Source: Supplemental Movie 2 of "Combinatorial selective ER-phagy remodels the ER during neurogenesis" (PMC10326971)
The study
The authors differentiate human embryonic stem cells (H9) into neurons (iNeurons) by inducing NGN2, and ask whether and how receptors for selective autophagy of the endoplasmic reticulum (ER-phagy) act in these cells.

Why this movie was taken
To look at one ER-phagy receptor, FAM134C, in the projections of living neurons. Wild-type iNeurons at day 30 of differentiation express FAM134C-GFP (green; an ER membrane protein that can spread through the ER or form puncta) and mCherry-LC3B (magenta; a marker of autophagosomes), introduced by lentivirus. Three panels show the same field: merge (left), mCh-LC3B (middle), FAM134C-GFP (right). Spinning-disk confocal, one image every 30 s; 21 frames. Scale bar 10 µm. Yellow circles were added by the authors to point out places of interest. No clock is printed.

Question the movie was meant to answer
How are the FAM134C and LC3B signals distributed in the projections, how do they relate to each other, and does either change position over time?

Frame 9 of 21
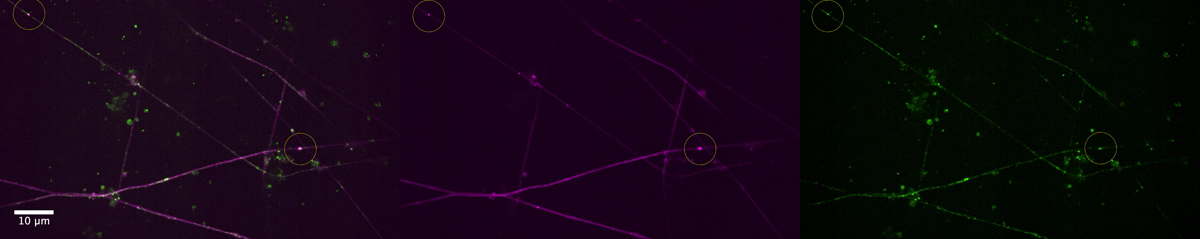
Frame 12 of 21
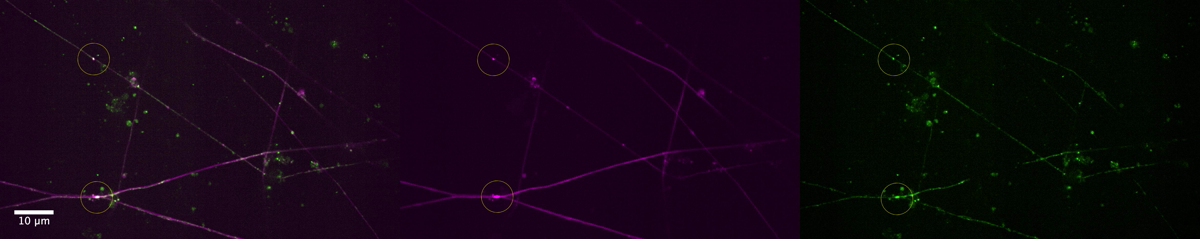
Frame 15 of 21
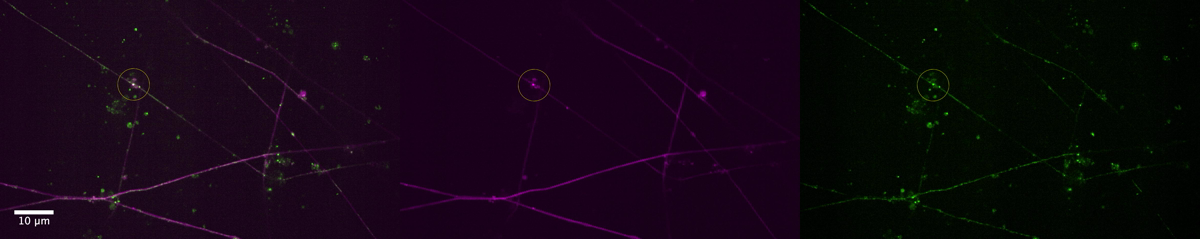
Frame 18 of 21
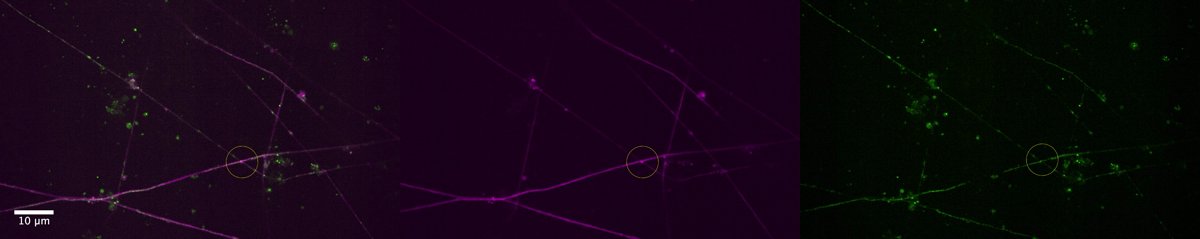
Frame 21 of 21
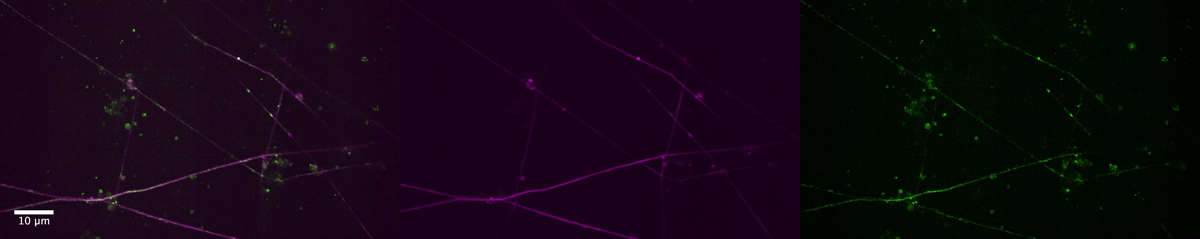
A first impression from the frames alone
An isolated FAM134C-rich body sends out a thread, then dims as a continuous FAM134C line joins it to the process. Seen: for most of the movie the FAM134C line on this thin process ends near the crossing. Roughly 5 µm further along the same line sits a bright, apparently isolated body that looks like off-process debris. In frame 14 the body carries a short tail pointing back toward the process, and the tail is gone in frame 15. From frame 18 a FAM134C line spans the interval, and the body is clearly dimmer than in frame 17 while connected. The link is still visible in frames 19-21. Inference: the body may be a cut-off ER island inside a very thin neurite. It may make a failed attempt at reconnection, then fuse with the axial ER and release its receptor into the new tubule. This would weaken the notes' reading that such off-process bodies are debris, at least for this one. Alternatives are a neurite moving into focus, or receptor filling ER that was already there.

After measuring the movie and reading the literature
Isolated ER-label pool rejoins its neurite and dims
In one case in one film of living human neurons, a blob of ER-protein label sat apart from the rest of that label inside an unbroken thin neurite, briefly put out a thread, and later lost about 60% of its brightness in the frame in which a labelled line joined it to the rest.

Axonal ER is usually described as continuous, and the authors filmed FAM134C to follow its capture by autophagosomes. The finding concerns a bright FAM134C body that looks like debris and later joins a process. It is one event in one movie. No second ER marker, lumen marker, FRAP or z-stack exists here, so membrane breakage and fusion cannot be tested.

The event is real. Along the thin neurite FAM134C ends at the crossing, about 5.8 um of label-free interval follows, then the body. In frame 14 a tail points back towards the process; it is gone in frame 15. Its signal equals the body's shortfall: body plus gap is 1260, 1321, 1275 in frames 13-15. In frame 18 a line spans the interval and the body drops from about 1250 to 542, staying at 351-601.

The LC3B channel shows a continuous neurite in all 21 frames, equally bright before and after, with the body as a swelling on it. LC3B at the body does not fall. So it is not off-process debris, and bleaching or a neurite entering focus is unlikely.

Some measurements go against a simple reading. The gap gains only 167 units in frame 18 while the body loses 671, and the whole process dips by 31% before recovering, when a separate bright punctum has arrived. One of seven reference objects dims to 0.67x.

Label gaps are not unique to this neurite. They also open or close in two others with LC3B nearly constant, but not in the intervals tested on two further neurites. Of seven closures, a neighbouring pool drained clearly in one, this event, and partly in another; draining is not a rule.

The best explanation is that an isolated pool probed, then connected and redistributed its receptor (about 0.7). A true membrane break and fusion is less certain (about 0.4): continuous ER poor in FAM134C remains possible, and overexpressed FAM134C can fragment ER in other cells. The TEX264 movies cannot test it.

The source paper uses the movie only for co-trafficking puncta; Fig. 2, Extended Data Figs 2 and 3 and the passages read do not report it. The nearest result is dynamic ER gaps in Drosophila axons lacking ER-shaping proteins. What is left is a single pool that probes, links and dims in a human neurite without such mutations: a new case of a known kind. Two ER markers at 1-2 s intervals and low expression would decide it.

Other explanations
1. Continuous ER poor in FAM134C through the gap, later filled by receptor (about 0.35). For: one marker; axonal ER can be 1-2 narrow tubules. Against: label at background, abrupt ends, tail extends and withdraws. Not excluded.
2. Neurite or tubule moving into focus (about 0.07). For: proximal line and total signal dip at frame 18, one nearby object at 0.67x. Against: LC3B line constant in brightness and width, most objects stable; methods state Perfect Focus. A tubule shifting slightly within the neurite is not strictly excluded; no z-stack.
3. Off-process debris (about 0.02). Against: body lies on the LC3B line and moves with its swelling.
4. Autophagosome/amphisome losing or quenching GFP (about 0.12). For: LC3B-positive; signal missing at frame 18. Against: swelling may just hold cytosolic LC3B; quenching would not make the line or the frame-14 tail.
5. Gaps promoted by FAM134C-GFP overexpression, light damage or poor health: concerns the cause, compatible with the event, untested (about 0.4). FAM134C overexpression fragments ER at an intermediate level in other cells.
6. Bleaching, display or splicing (<0.02): local, abrupt, one channel.

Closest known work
NEAREST: PMC5576921 (opened). Drosophila axons lacking Rtnl1/ReepA/ReepB show ER-marker gaps with intact plasma membrane; gaps block FRAP recovery, and in one video an ER piece of 5 um moves, closing one gap and opening another. Same: dynamic gaps in intact axons. Differs: mutants, wild type continuous, most gaps stable. LEFT AS NEW: one isolated pool that extends and withdraws a thread, then links and dims, and 30 s label gaps in reporter-expressing human neurites with no ER-shaping mutation.
PMC2668765 (opened): reversible ER fission in hippocampal neurons, mainly NMDA-driven; fusion noted from about 20 min; spontaneous fission then fusion only mentioned as unpublished.
PMC6876568 (opened): reticulon fission balanced by atlastin; mechanism, not this event.
PMC6792018 (opened): VAP/SCRN1 loss makes axonal ER discontinuous; controls remodel.
PMC7025499 (opened): review proposing axonal ER break and repair.
PMC11420577 (opened): review noting disconnected ER elements in dendrites and presynapses.
PMC8447607 (opened): FAM134C overexpression and ER fragments, non-neuronal.
PMC11316074 (opened): FAM134B/C double loss alters axonal ER in mice; no such live event in passages read.
PMC9432840 (opened): FAM134C regulation.

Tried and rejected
Focus drift: LC3B line and most reference objects stable, though a proximal dip at frame 18 is unexplained. Debris: LC3B kymograph. Off-process tracks: no frame-18 step. Conservation after linkage: failed at frame 18, later confounded by a moving punctum. Draining as a general feature of closure: not supported, 1 clear and 1 partial of 7. Gaps everywhere: not supported; none in the intervals tested on two other neurites (A, D), and only sub-2-um dips in a third (F), not counted. Earlier tails (frames 3, 5, 6): seen faintly by eye, not claimed. Label beyond the body: about zero to the end, so no distal link. Frame-9 body value probably contaminated by an author circle.

